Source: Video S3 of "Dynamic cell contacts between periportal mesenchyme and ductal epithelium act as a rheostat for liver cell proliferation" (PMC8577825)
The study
The authors grow mouse liver ductal cells together with SCA1+ mesenchymal cells, which lie around the bile ducts in the liver, and test how the mesenchymal cells affect ductal cells through secreted factors and through direct contact.

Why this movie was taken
Ductal cells from organoids and expanded mesenchymal cells were encapsulated in agarose microgels with a microfluidic device, embedded in Matrigel and cultured in mesenchymal medium without added organoid growth factors. Individual organoids, with or without mesenchymal contact, were filmed live from about day 4-5. This one is the non-contacted case: an organoid near, but not touched by, a mesenchymal cell. Ductal nuclei are green (nuclear GFP); mesenchymal nuclei are red (nuclear tdTomato). Panels, left to right, appear to be brightfield, fluorescence and merge. Frames are 15 min apart; the printed clock runs from 00:00 to 20:00 (hours:minutes). No scale bar is seen; which of the two confocal microscopes described was used is not stated.

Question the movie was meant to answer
What happens to the size, shape and cell number of a ductal organoid over time when no mesenchymal cell touches it?

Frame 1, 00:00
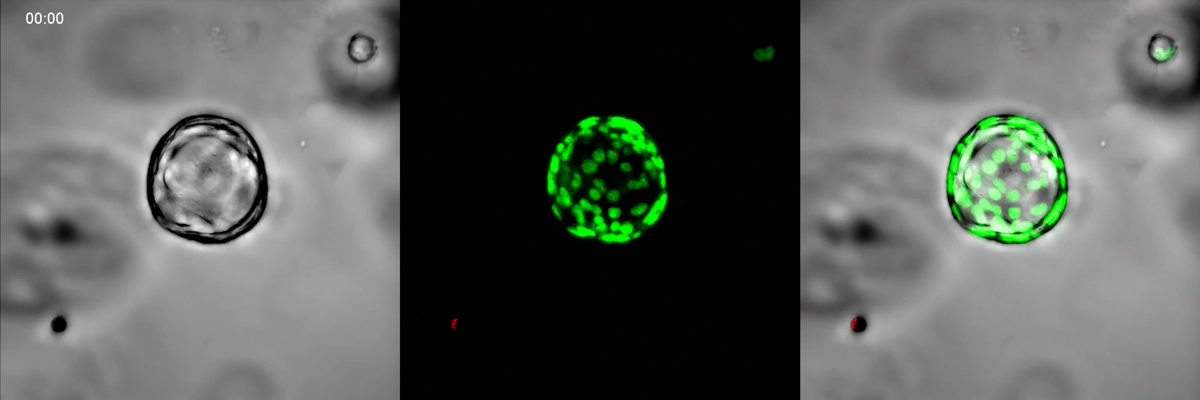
The ductal cells have built a closed, single-layered cyst, the organoid equivalent of a bile duct wall. Their nuclei form a shell around a nucleus-poor centre, which fits a fluid-filled lumen. In ductal organoids generally, the apical faces point inward and the basal faces meet the matrix. Ion secretion draws water into the lumen, and the resulting pressure stretches the wall while tight junctions limit leakage. Growth therefore depends on both fluid filling and cell division, and the nuclear GFP helps separate the two by letting nuclei be followed as the cyst changes size.

In the liver, SCA1+ mesenchymal cells lie against the duct and can signal through secreted factors or by touch. In a later protocol for this kind of co-culture, the mesenchymal medium supplies WNT3A but none of the other organoid growth factors, and ductal cells expand poorly when mesenchymal cells are scarce (PMC10251150). Much of the soluble support here therefore probably comes from mesenchymal cells in the culture, perhaps together with WNT3A in the medium. The movie asks how the epithelium behaves when that support comes without contact.

At the start, the cyst is rounded and already inflated. Nuclei seen edge-on are flattened along the wall while those seen face-on are rounder, as expected of a thin, stretched epithelium. The only tdTomato nucleus in view is a small sliver well away from the wall, at the edge of a compact dark body that is probably its own rounded cell; whether that cell is healthy is unclear. A separate small GFP-positive cell or cluster has formed no large cyst.

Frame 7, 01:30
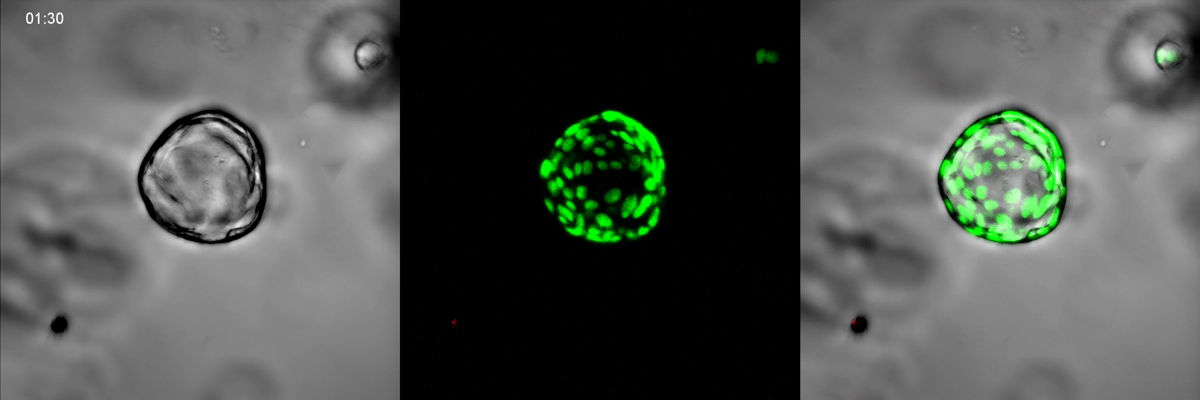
The ductal cells appear to be moving together around the cyst as it swells slightly. Face-on nuclei that can be followed from frame to frame, including a large isolated one, drift the same way across the near surface while largely keeping their neighbours. Those ahead approach the rim and others come into view behind them. This fits rotation of the whole wall, probably by cells crawling on the matrix while held together by junctions, as known in other epithelial cysts. Passive rolling in the gel could look similar.

The outline widens by only a few percent and bulges on one side, turning from rounded to blunt-cornered. The lumen is clearly still sealed, and modest fluid filling against uneven wall tension or gel resistance could explain the shape. Some nuclei sit in close pairs, but no division can be followed with confidence, so growth in cell number is unproven.

The tdTomato nucleus fades to a speck beside an unchanged dark body, through cell decline, bleaching or focus, and makes no contact.

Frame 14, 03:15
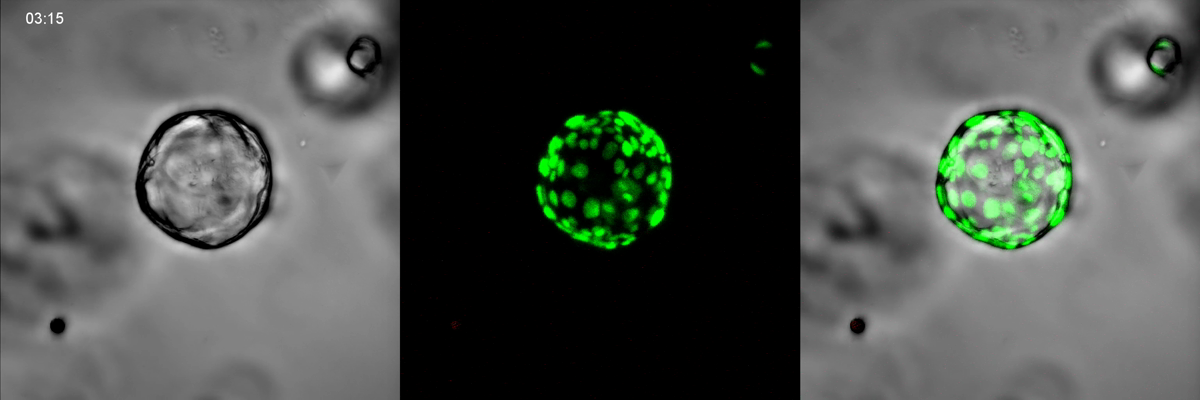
A ductal cell in the cyst wall appears to be dividing, good evidence that cell number is rising as well as fluid volume. Around 02:45 one bright nucleus gives way to a dim cloud about the size of a whole cell, as expected when the nuclear envelope breaks down and GFP spills into the cytoplasm. The cloud then becomes two-lobed, and by 03:15 brighter signal is reappearing within it, probably as new nuclei re-import GFP. Overlapping daughters cannot yet be separated confidently.

The small GFP-positive neighbour gives an even cleaner case. Its bilobed signal spreads into one dim, round, cell-filling cloud from 01:45 to 02:15, concentrates into two separate bodies at 02:30, and forms two compact nuclei from 02:45 on opposite sides of a small ring. Mitosis there lasts under an hour; the lobed start could have been one indented nucleus or two touching ones.

The main cyst widens by roughly 7–8%, and its outline area grows about 13%, while its bulge smooths out, consistent with lumen pressure evening out the wall. Nuclei keep drifting the same way at a steady pace, supporting sustained rotation. The tdTomato speck has almost vanished, still without contact.

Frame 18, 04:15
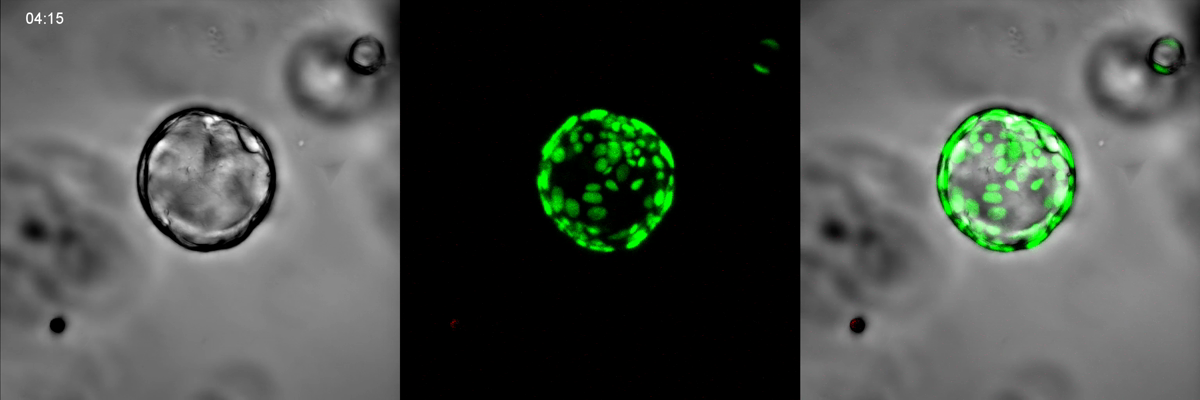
The dividing ductal cell has left mitosis. By 03:30 its diffuse GFP cloud is gone and compact nuclei lie in its place, as expected once rebuilt envelopes re-import GFP. Two small nuclei there, probably the daughters, stay separated and travel on together through 04:15. The brightest spot inside the cloud at 03:15 was perhaps an overlapping neighbour, not a daughter. Another bright nucleus on the upper near face turns broad and hazy at 04:15, possibly entering mitosis, though overlap could look the same.

The wall is turning as one sheet. Rim nuclei all circulate in the same direction, roughly 20–30° in this hour, while face-on nuclei sweep around a slow-moving upper region, which fits a tilted rotation axis. Surrounding objects hardly move, so gel drift is unlikely and coordinated crawling remains the best guess.

The cyst widens only about 2–3%, so the lumen stays sealed and inflated. The tdTomato speck brightens slightly, so its earlier dimming may partly reflect focus; it still makes no contact.

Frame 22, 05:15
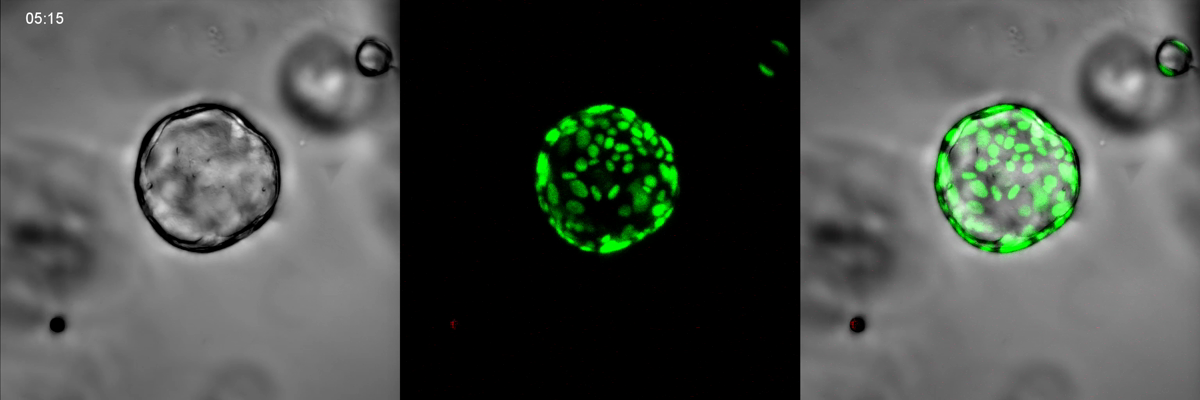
More ductal cells now appear to be entering mitosis, so the cyst is probably still adding cells without mesenchymal touch. A dim nucleus near the middle of the near face loses its compact outline and by 04:45 is only a faint cloud, as expected when nuclear GFP escapes a broken-down envelope, although movement out of focus could look similar. A brighter nucleus on the lower flank enlarges by 05:00 and is a broad haze at 05:15, stronger evidence of envelope breakdown. No daughters of either cell are visible yet. The hazy nucleus noted at 04:15 has given way to compact nuclei by 04:45, through either a quick division or the separation of overlapping nuclei.

The cyst widens by about 4–5%, with a bluntly angular outline, and the crowded upper nuclei spread apart. This fits lumen filling that stretches a sealed wall. The sheet keeps rotating the same way, roughly 25° in the hour. The tdTomato speck remains distant and essentially unchanged.

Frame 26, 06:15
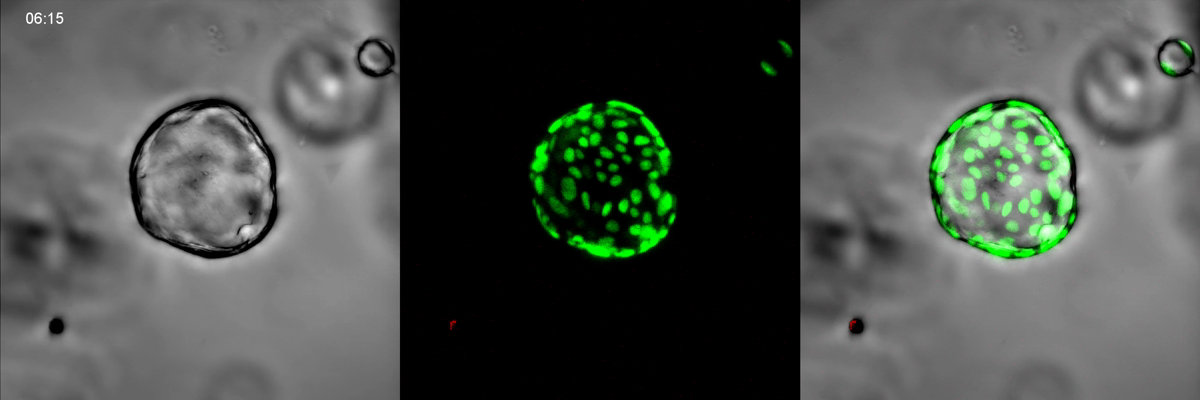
The ductal epithelium has completed at least one division, firmer evidence that cell number rises without mesenchymal touch. The hazy flank cell from 05:15 starts to regain brighter GFP within its cloud at 05:30. By 05:45 the haze is gone and two new compact nuclei flank its unchanged neighbours, then travel on with the sheet, as expected of daughters re-importing GFP. The dim central cell probably divided too: two equally faint nuclei are present from 05:45, consistent with shared low GFP.

The wall is also losing its smooth, taut shape. A shallow notch between nuclei on one flank appears by 06:00 and deepens by 06:15, while nuclei crowd just below it beside a new refractile spot. The cyst lengthens by about 5% with little change in width, so it has not deflated. Local contraction, buckling or an early leak are all possible.

Rotation continues the same way, roughly 15–20°. The distant tdTomato nucleus brightens to near its starting level, so its earlier fading was not lasting bleaching or loss; focus is a likely cause. It still makes no contact.

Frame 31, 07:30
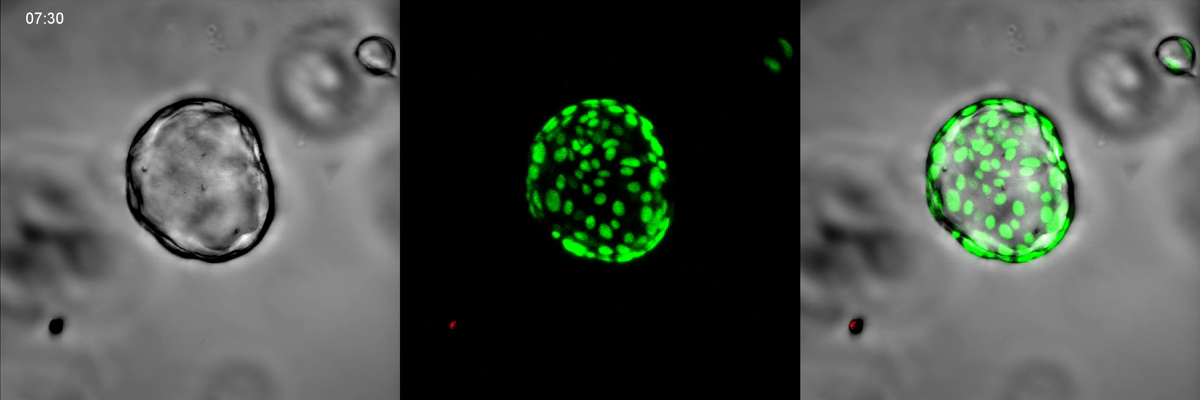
The ductal wall largely recovers from its dent, which argues against the early leak considered at 06:15. By 06:45 the notch has opened into a flattened flank, the nuclei crowded below it have spread out and the refractile spot has gone. The cyst keeps its width and lengthens by about 3%, so the lumen is still pressurised. A passing local contraction or fold that lumen pressure pushed out again is a likely cause. The flank stays slightly concave at 07:30, so tension there is probably still uneven.

The sheet keeps rotating, roughly 15–20° in 75 minutes, slower than before. After 07:00 near-face nuclei move more sideways, more than the small shift of the cyst explains, so the rotation axis may be tilting. No new division can be followed with confidence.

The small GFP-positive neighbour enlarges slightly and develops a short pointed process, perhaps a cell protrusion gripping the matrix. The distant tdTomato speck still makes no contact.

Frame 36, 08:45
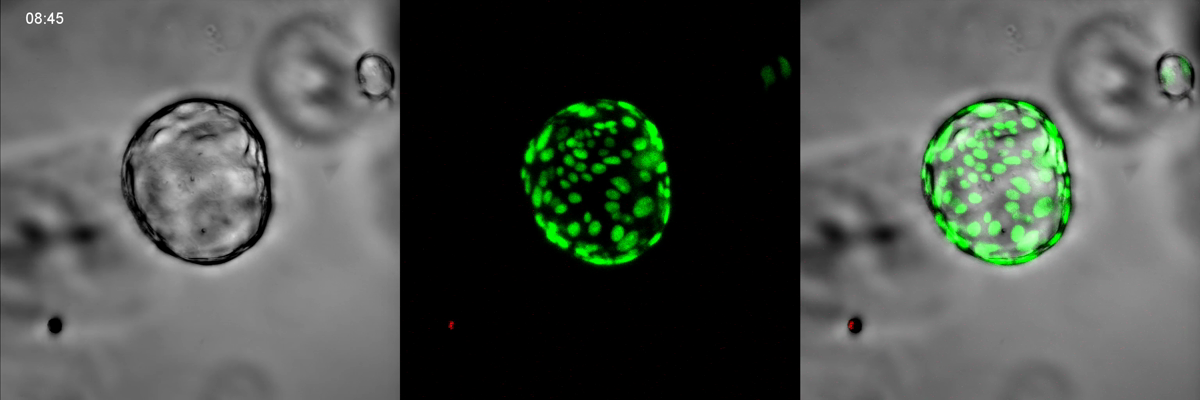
Another ductal cell appears to enter mitosis, so the epithelium probably continues to proliferate without mesenchymal touch. On the upper flank, a faint haze at 08:00 grows by 08:15 and 08:30 into a cell-sized GFP cloud, still there at 08:45, as expected when the nuclear envelope breaks down. No daughters are visible yet. A large nucleus lower on that flank keeps a defined outline as it comes into face-on view; it may be replicated and nearing division, or polyploid.

The sheet keeps rotating the same way, roughly 20–25°, a little faster than in the previous interval, so the dent did not lastingly slow its movement. The opposite wall bulges into a blunt corner around 08:00, then rounds off by 08:45, while the formerly dented flank straightens and its crowded nuclei spread. The outline area hardly grows until about 08:00 and rises only about 3–4% over the whole interval, which fits a sealed lumen pressing against shifting wall tension.

The small neighbour's nuclei dim, perhaps through focus, and its process changes shape, which fits a dynamic protrusion. The tdTomato speck still makes no contact.

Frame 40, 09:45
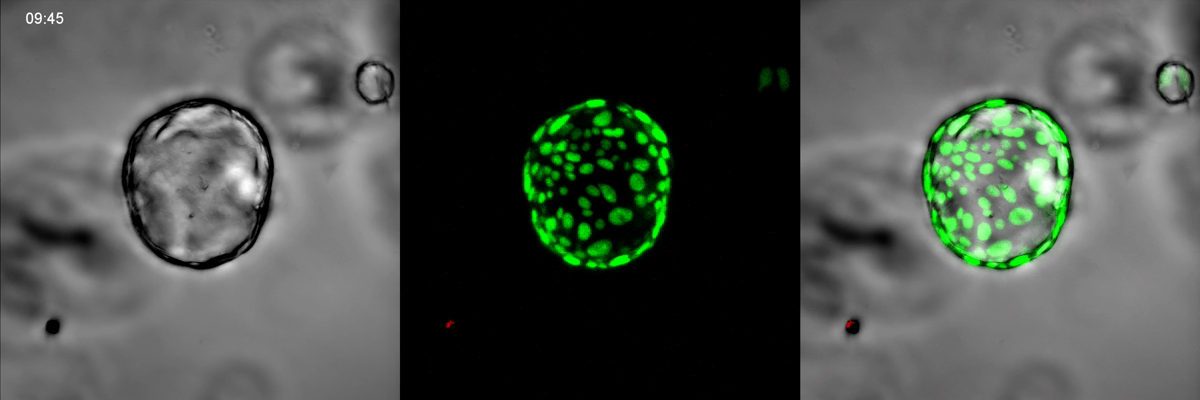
Two more ductal cells have probably divided, so the epithelium keeps adding cells without mesenchymal touch. The mitotic cloud on the upper flank is gone by 09:00, replaced by compact nuclei, as expected when rebuilt envelopes re-import GFP, though the daughters are hard to tell from close neighbours. A second division is clearer: near the opposite flank, a compact nucleus at 09:00 becomes a dim cloud at 09:15, stretches into a band at 09:30, and is replaced by two small nuclei at 09:45, so most of mitosis took under an hour. The large nucleus noted at 08:45 stays intact, so it is not in mitosis yet.

The sheet keeps rotating the same way, roughly 15–20°. The formerly dented flank now curves outward, while the cyst lengthens only about 2% without widening, so lumen pressure is mainly reshaping the wall. The small neighbour appears to have withdrawn its process, and the tdTomato speck remains distant.

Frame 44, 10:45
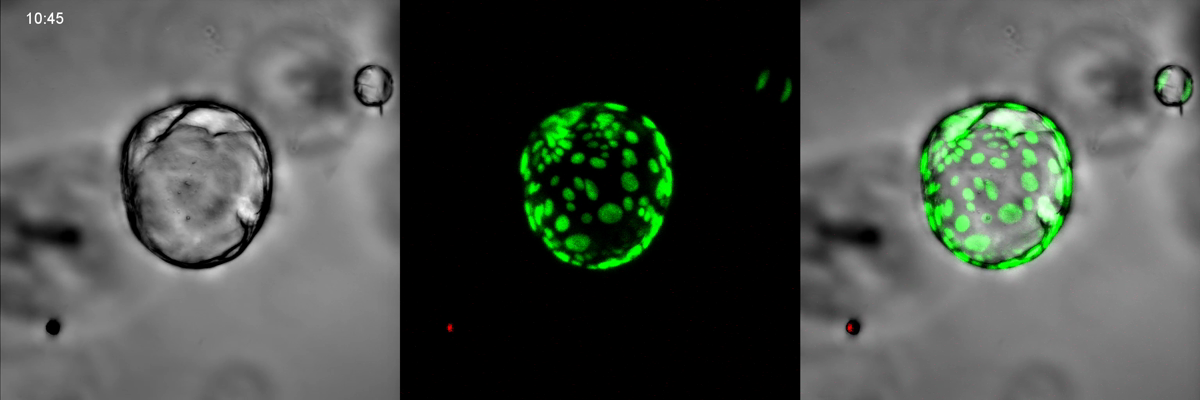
Part of the ductal wall is now crowding and probably folding inward, while the cyst holds its size. From 10:15, nuclei on the upper flank press together and blur into one another, and by 10:45 they form a dense patch beneath a thick inner crease; a second crease appears on the opposite lower flank. From 10:00 the outline area stays level, neither growing nor shrinking, so filling has paused but the lumen has not emptied. Local contraction, or crowding in a sheet no longer stretched evenly, could produce this.

Another ductal cell probably divides: near the top, a bright paired signal spreads into a broad haze at 10:15, persists at 10:30 and is replaced by small compact nuclei at 10:45, although crowding hides which are daughters. The large lower nucleus still has not entered mitosis, which makes polyploidy somewhat more plausible.

Rotation continues in the same direction, roughly 10–15°, not clearly slower at the rim. The small neighbour extends a thin process again, fitting dynamic probing of the matrix, and its pair of nuclei turns about 25° in the same sense as the cyst. The distant tdTomato speck remains out of contact.

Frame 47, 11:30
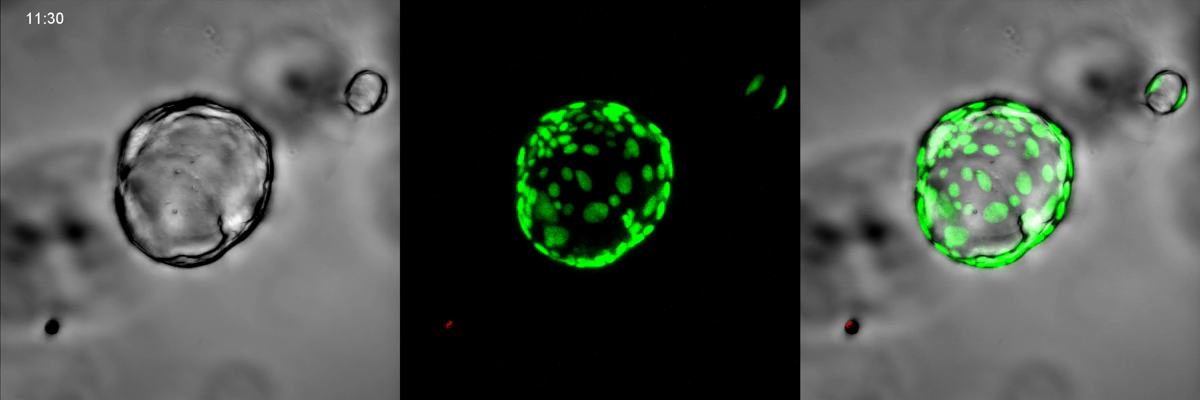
The ductal wall relaxes in one place and buckles in another, while a further cell appears to enter mitosis. A face-on nucleus on the lower flank stays compact through 11:15, then becomes a broad, dim cloud at 11:30, as expected when envelope breakdown releases nuclear GFP; no daughters are visible yet. The large nuclei remain intact.

On the upper flank, the crowded patch resolves into separate nuclei from 11:00 and its inner crease fades, so that infolding was transient; some of its blur at 10:45 may have been mitotic GFP. On the opposite lower flank the crease lengthens inward, and nuclei there bunch into a clump by 11:15. Local contraction or compression of a crowded sheet could cause this. The cyst widens only about 2% with no change in length, so the lumen shows no sign of emptying.

The sheet keeps turning the same way, roughly 10°. The small neighbour withdraws its process, becomes oval and shifts slightly toward the cyst, perhaps through matrix traction. The tdTomato speck makes no contact.

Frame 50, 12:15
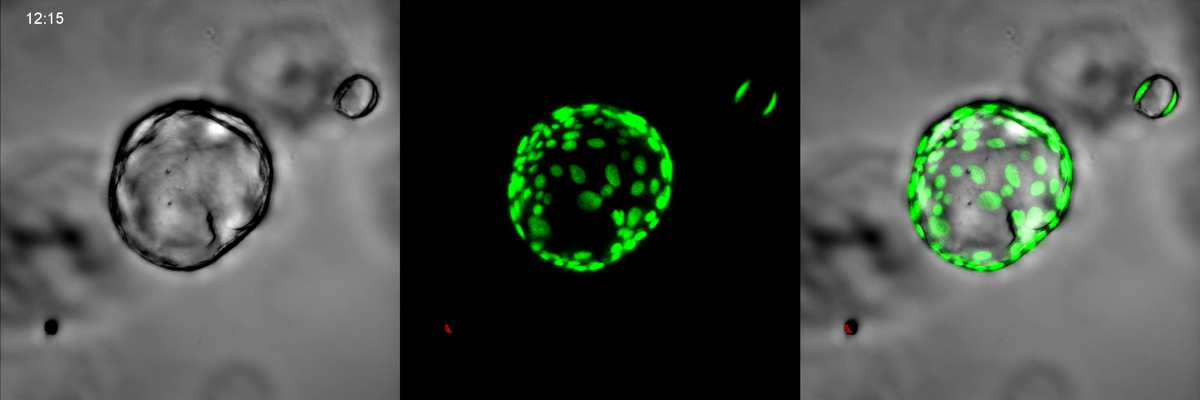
A ductal cell completes division, so the epithelium is still adding cells without mesenchymal touch. The GFP cloud on the flank from 11:30 has condensed by 11:45, and by 12:00 two small compact nuclei appear among neighbours that can still be recognised. They move apart and remain at 12:15, as expected of daughters re-importing GFP. The large, irregular nucleus just below stays undivided.

The cyst widens by about 4% with almost no lengthening, and the crease-bearing flank becomes rounder outside even as the crease reaches farther inward. The lumen therefore appears sealed and filling, while the crease is probably an epithelial fold rather than a collapse. A rim nucleus moves into the clump beside it, suggesting that the circulating sheet carries cells into this fold and crowds them. Rotation continues the same way, roughly 10°.

The small neighbour moves closer, briefly extending a short process toward the cyst around 12:00. Traction is plausible, although nearby out-of-focus material also shifts. The tdTomato speck makes no contact.

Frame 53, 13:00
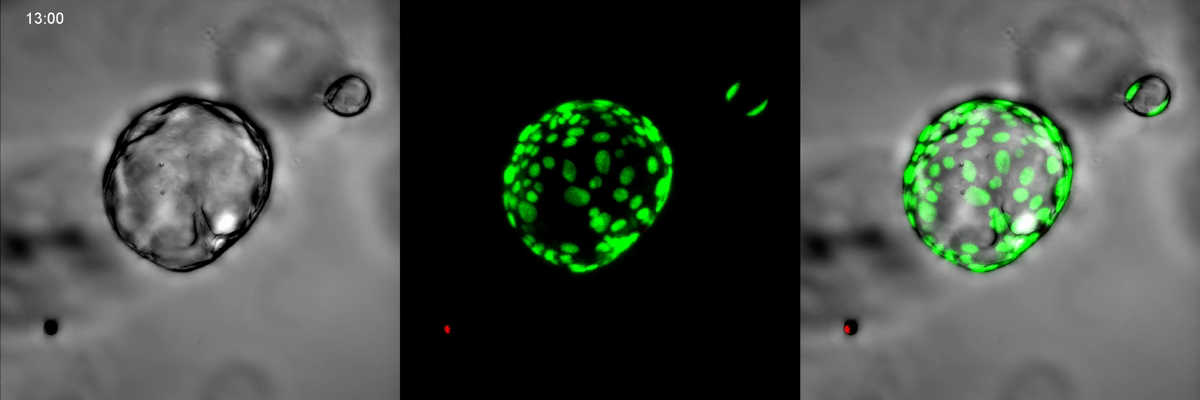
The ductal wall is folding more deeply while the cyst as a whole stays inflated. The crease curves farther along the lumen and a bright refractile spot appears beside it by 12:45, perhaps a pocket between folds. The clumped nuclei rearrange: one inner nucleus catches up with and overlaps another, while those at the flattened flank hardly move and crowd into a dense patch by 13:00. Cells arriving with the circulating sheet may be jamming at this fold, although local contraction could also draw them together. The cyst still grows about 3% in both directions, which argues against net fluid loss.

Elsewhere the sheet turns the same way, roughly 10–15°, and nuclei crowded on the opposite upper flank spread apart. Near the large flank nucleus, a smaller one fades to a faint haze by 12:45, possibly entering mitosis, or leaving focus. No division is clearly completed.

The small neighbour edges toward the cyst, and its two nuclei turn about 10° together. The tdTomato speck remains distant.

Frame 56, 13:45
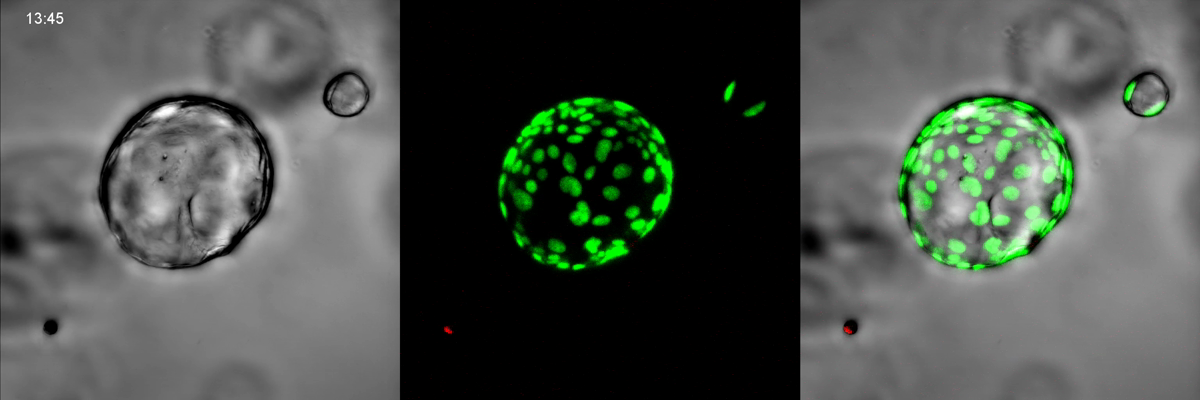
The ductal cells are loosening the jam in the wall fold, and the sheet appears to carry the fold with it. The dense patch on the flattened flank breaks up: nuclei at its leading edge separate by 13:30, leaving a gap in the rim behind it at 13:45. The inner clump, no longer lagging, moves on in the direction of rotation, and the crease travels with it, as expected of an epithelial fold. The refractile spot shrinks by 13:15 and is gone by 13:45, so any pocket there was short-lived. The cyst widens about 3% without lengthening, so the lumen still appears sealed.

Rim nuclei turn roughly 15°, while nuclei near the middle of the near face barely move. The large central nucleus becomes kidney-shaped by 13:45, through lobing or overlap, with no mitotic haze. The dim haze on the flank yields no daughters.

Very faint tdTomato-channel specks travel with the crowded flank, perhaps debris autofluorescence; they are too weak to indicate mesenchymal contact. The tdTomato nucleus stays distant.

